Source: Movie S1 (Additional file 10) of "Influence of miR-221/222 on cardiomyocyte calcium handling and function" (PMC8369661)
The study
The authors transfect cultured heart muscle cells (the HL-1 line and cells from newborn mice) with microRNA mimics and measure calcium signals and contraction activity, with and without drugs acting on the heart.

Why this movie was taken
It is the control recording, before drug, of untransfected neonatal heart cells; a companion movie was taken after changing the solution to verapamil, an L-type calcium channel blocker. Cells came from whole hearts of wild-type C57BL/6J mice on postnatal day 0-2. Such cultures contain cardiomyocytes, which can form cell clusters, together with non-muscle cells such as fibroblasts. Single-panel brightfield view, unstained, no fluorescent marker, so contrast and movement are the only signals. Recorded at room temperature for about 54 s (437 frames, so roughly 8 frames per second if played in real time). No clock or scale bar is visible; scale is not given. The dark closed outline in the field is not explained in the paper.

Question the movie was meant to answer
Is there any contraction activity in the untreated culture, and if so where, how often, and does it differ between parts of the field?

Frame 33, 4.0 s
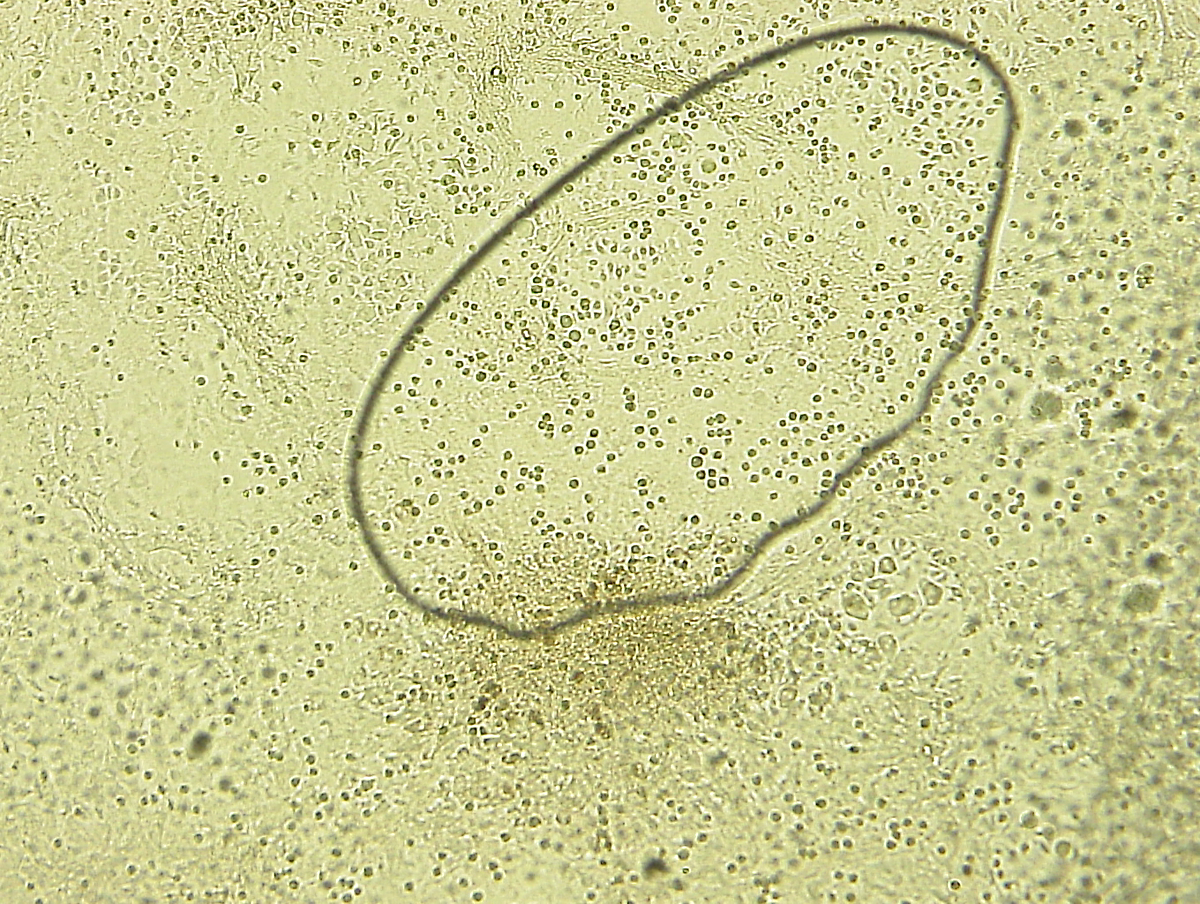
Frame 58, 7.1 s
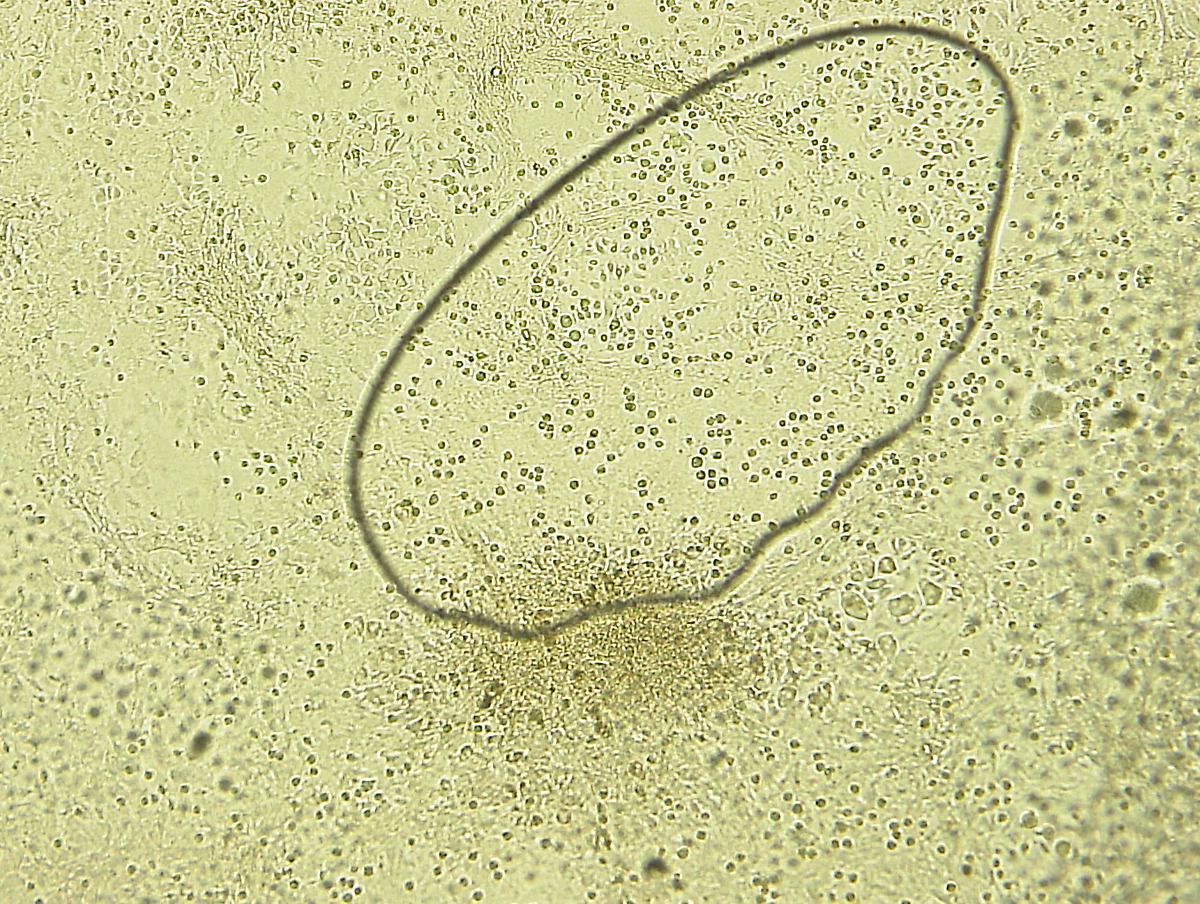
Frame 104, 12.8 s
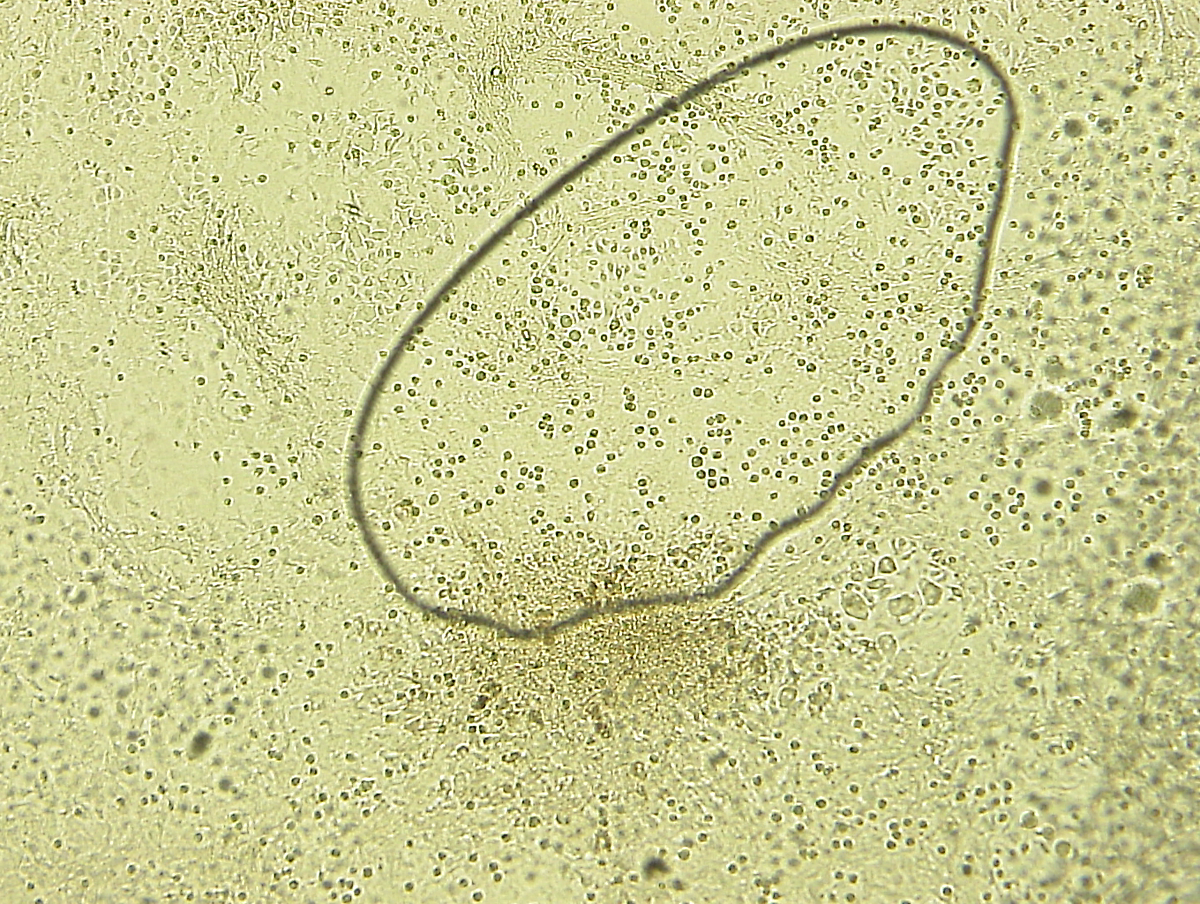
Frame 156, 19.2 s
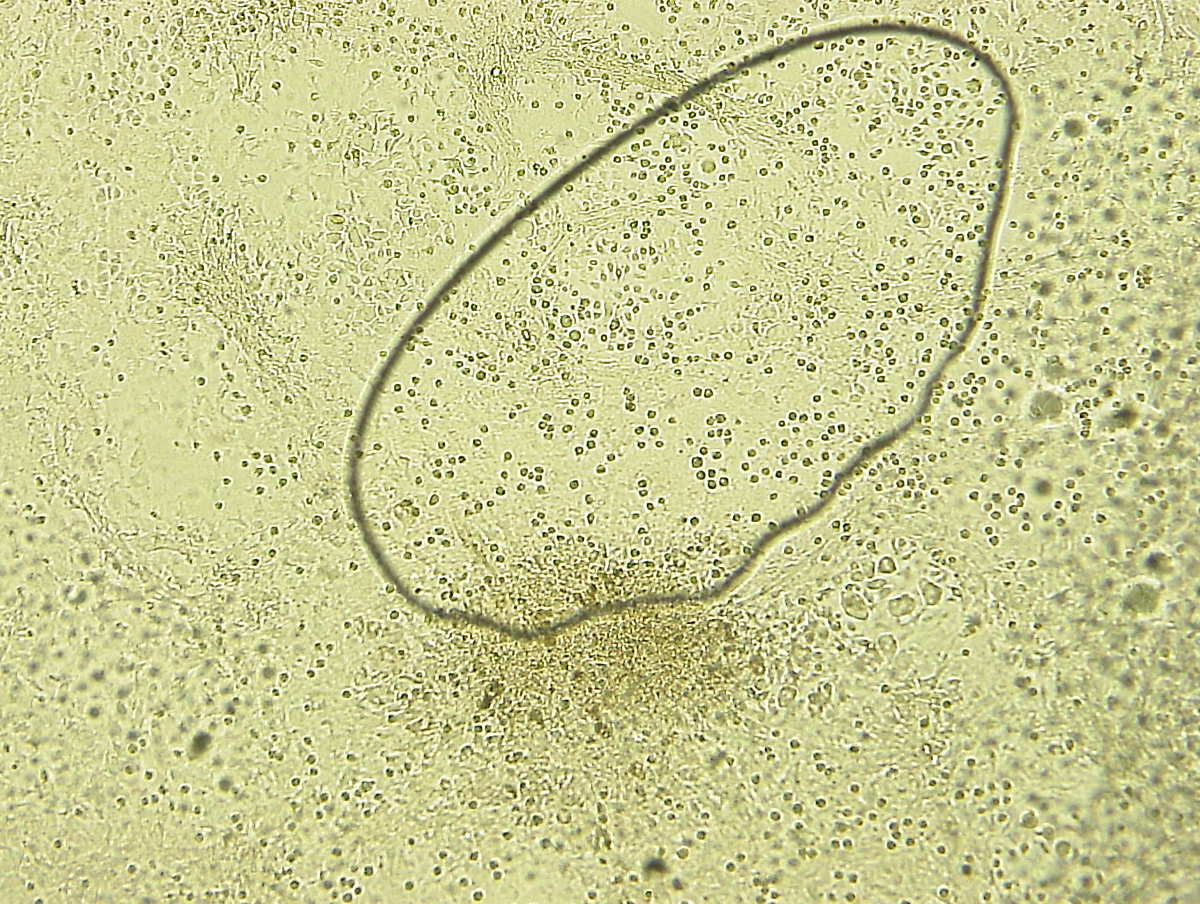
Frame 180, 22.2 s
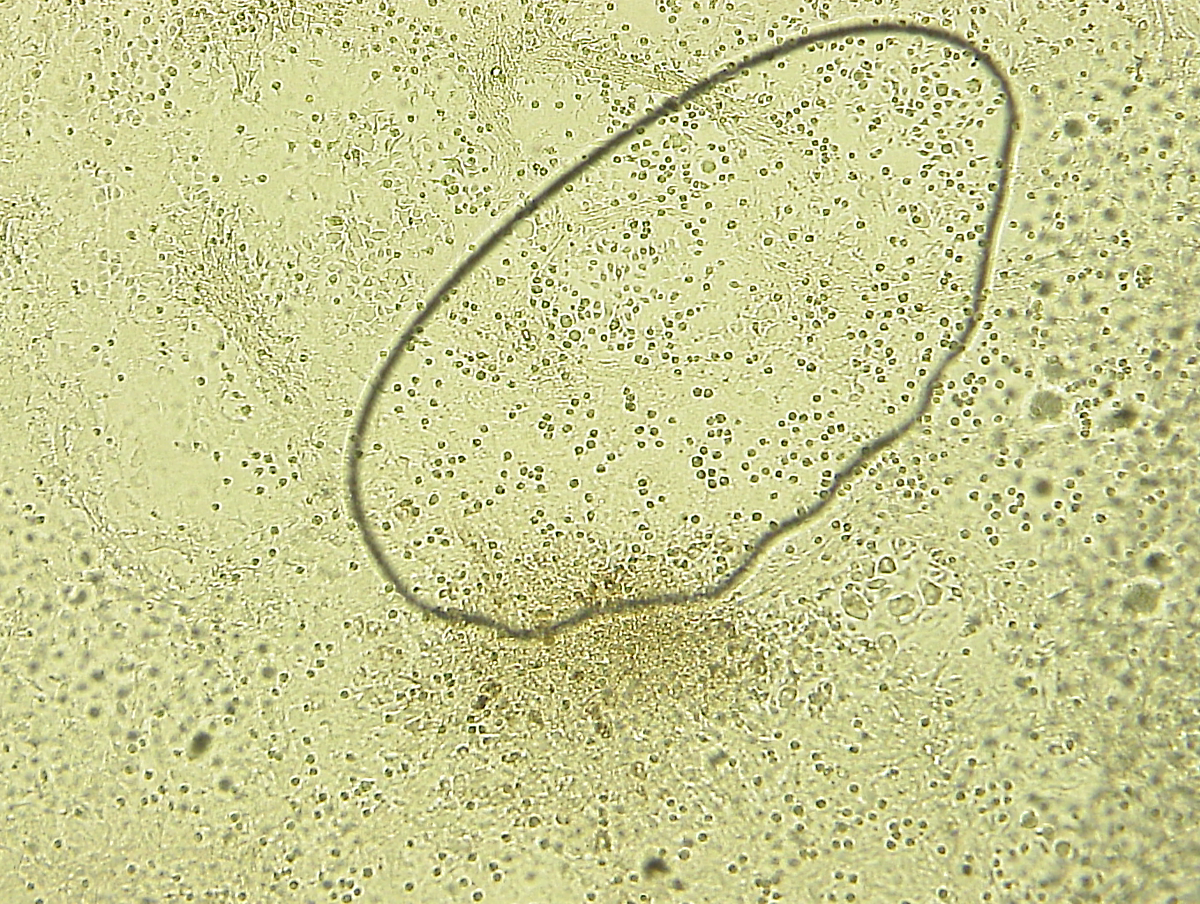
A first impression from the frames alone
The inner patch answers each close pair only once. Notes timings: the patch twitches with the cluster or one frame step later, but gives one twitch per pair in all twelve pairs. This looks like 2:1 or rate-dependent conduction block at a fixed place: muscle at the junction or in the patch is probably still refractory 0.25-0.5 s after the first beat, or the junction passes too little current for early beats. A weak second twitch below what these frames resolve is the main alternative. It also suggests that the patch does not generate the second beat.

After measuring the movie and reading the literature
Two inner patches miss the early second beat
In one untreated mouse heart-cell culture, a large cluster beat twice within half a second on twelve occasions, and a small neighbouring patch that twitched near each of the other 37 beats showed no detectable answer to the early second beat, although two such twitches could not be told apart in about a third of the pairs.

Heart muscle that has just fired cannot fire again at once, so a neighbour that recovers slowly or is weakly joined should answer only the first of two quick beats. The question was whether the inner patch does this. Only movement was filmed: voltage, calcium and pacing tests are missing, so the cause remains untested.

The large cluster beat 49 times, with twelve close pairs. Two inner patches fit the description. Both twitched near all 37 other beats. The left patch showed no second twitch in any of the 12 pairs. I then added artificial second twitches to the traces. One of half normal size would have been found at least 80% of the time in eight pairs, but only about half the time in the other four. The right patch was well tested in five pairs, all without a second twitch, and gave one ambiguous rise at 316/318 that counts against the claim. Smaller twitches, 10-20%, are mostly not excluded. ROI 7 and ROI 9 moved nearly fully at second beats, though weakly in 316/318; the lower right region moved less than normal.

Pulling by the cluster is unlikely, since in verapamil the cluster moves while the patches are nearly still. The skipping area is broad and includes the outer ROI 2 strip. This is failure of early beats, not steady 2:1 block. Recovery time is the likeliest reason: the patches had fired only 0.1-0.4 s before, and in other dishes calcium peak and return times are about 0.2 and 0.35 s. A weak junction, or firing without contraction, remains possible.

The patches do not simply follow. They led or matched the cluster in 13/25 (left) and 12/25 (right) single beats, against 1/12 and 0/12 first beats of pairs. They might therefore return the impulse and cause the second beat, so the first reader's conclusion that the patch does not generate it does not follow. But this echo is weakly supported: about half of the single beats had the same lag without a pair, close groups continued in verapamil with patches still, and these comparisons were chosen after seeing the data.

The passages of the paper read do not describe this timing, but Figure S1 could not be opened. Rate-dependent block in cultured heart cells is known. What is left as new is one spontaneous, unpaced example, in one dish, not repeated in the three other movies opened.

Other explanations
1) Weak second twitch below detection, about 15%: open for 10-20% twitches in most pairs, and for half-size twitches in 4 of 12 (left) or 6 of 12 (right, excluding 316) pairs; right 316/318 may contain one. Against: no rise in 8/8 testable left pairs.
2) Electrical capture without visible twitch (unrecovered calcium release), about 15%: untested.
3) Passive tug by the cluster, about 3%: against, cluster second beats do not move the patches, patches sometimes lead, and in verapamil they are nearly still beside a moving cluster.
4) Missed by 8 frames/s sampling, about 3%: 37 of 37 other beats are caught and full-size second twitches would be found in 84-100% of trials (left).
Origin of the second beat is a separate question. Echo through the patch network, about 20%. For: patches lag in 11/12 (left) and 12/12 (right) pairs; ROI 2 had fired shortly before in 3/12 firsts vs 18/25 singles (p 0.01). Against: patches also lag in 12/25 and 13/25 singles without a pair; ROI 2 firing after the first beat does not differ clearly (10/12 vs 12/25, p 0.07); in verapamil close groups occur with patches still. Second pacemaker at the top: ROI 3 fires just after the first beat in 6/12 vs 2/25 (p 0.008), but not in the other six. All these tests were chosen after seeing the data.

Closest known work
Nearest, PMC6610482 (opened): optical mapping of patterned human stem-cell heart muscle; regional, 2:1 and unidirectional block at fast pacing, distal to a narrow bridge. Same: early or fast beats fail in a fixed region. Differs: paced, human, designed geometry, electrical signal. Left as new: only a spontaneous, unpaced example in a mouse culture, seen by contraction, with the patches sometimes leading.
PMC3123623 (opened): networks joined by fibroblasts conduct slowly and lose synchrony at times; passages read do not describe premature-beat failure.
PMC8886216 (opened): video of beating regions whose relative timing varies.
PMC12900431 (opened): spheroid phase-resetting and parasystole model with delay and refractory block.
PMC4352155 (opened): clinical escape-echo bigeminy, analogue of the echo idea.
PMC4452796 (opened): spontaneous reentry in neonatal rat monolayers.
PMC8178324 (search result, not opened).

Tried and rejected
Passive tug; duplicated frames; missed sampling; a single narrow junction; preceding interval as the cause of pairs (firsts 6-12, singles 9-15 frames, overlapping); top bundle as sole trigger (6 of 12). My earlier limit of 10-15% in nine pairs was rejected by the injection test. A first rise measure gave misleading negative values when patches led or had not relaxed. ROI 6 and ROI 8 looked fast and irregular and were not interpreted.

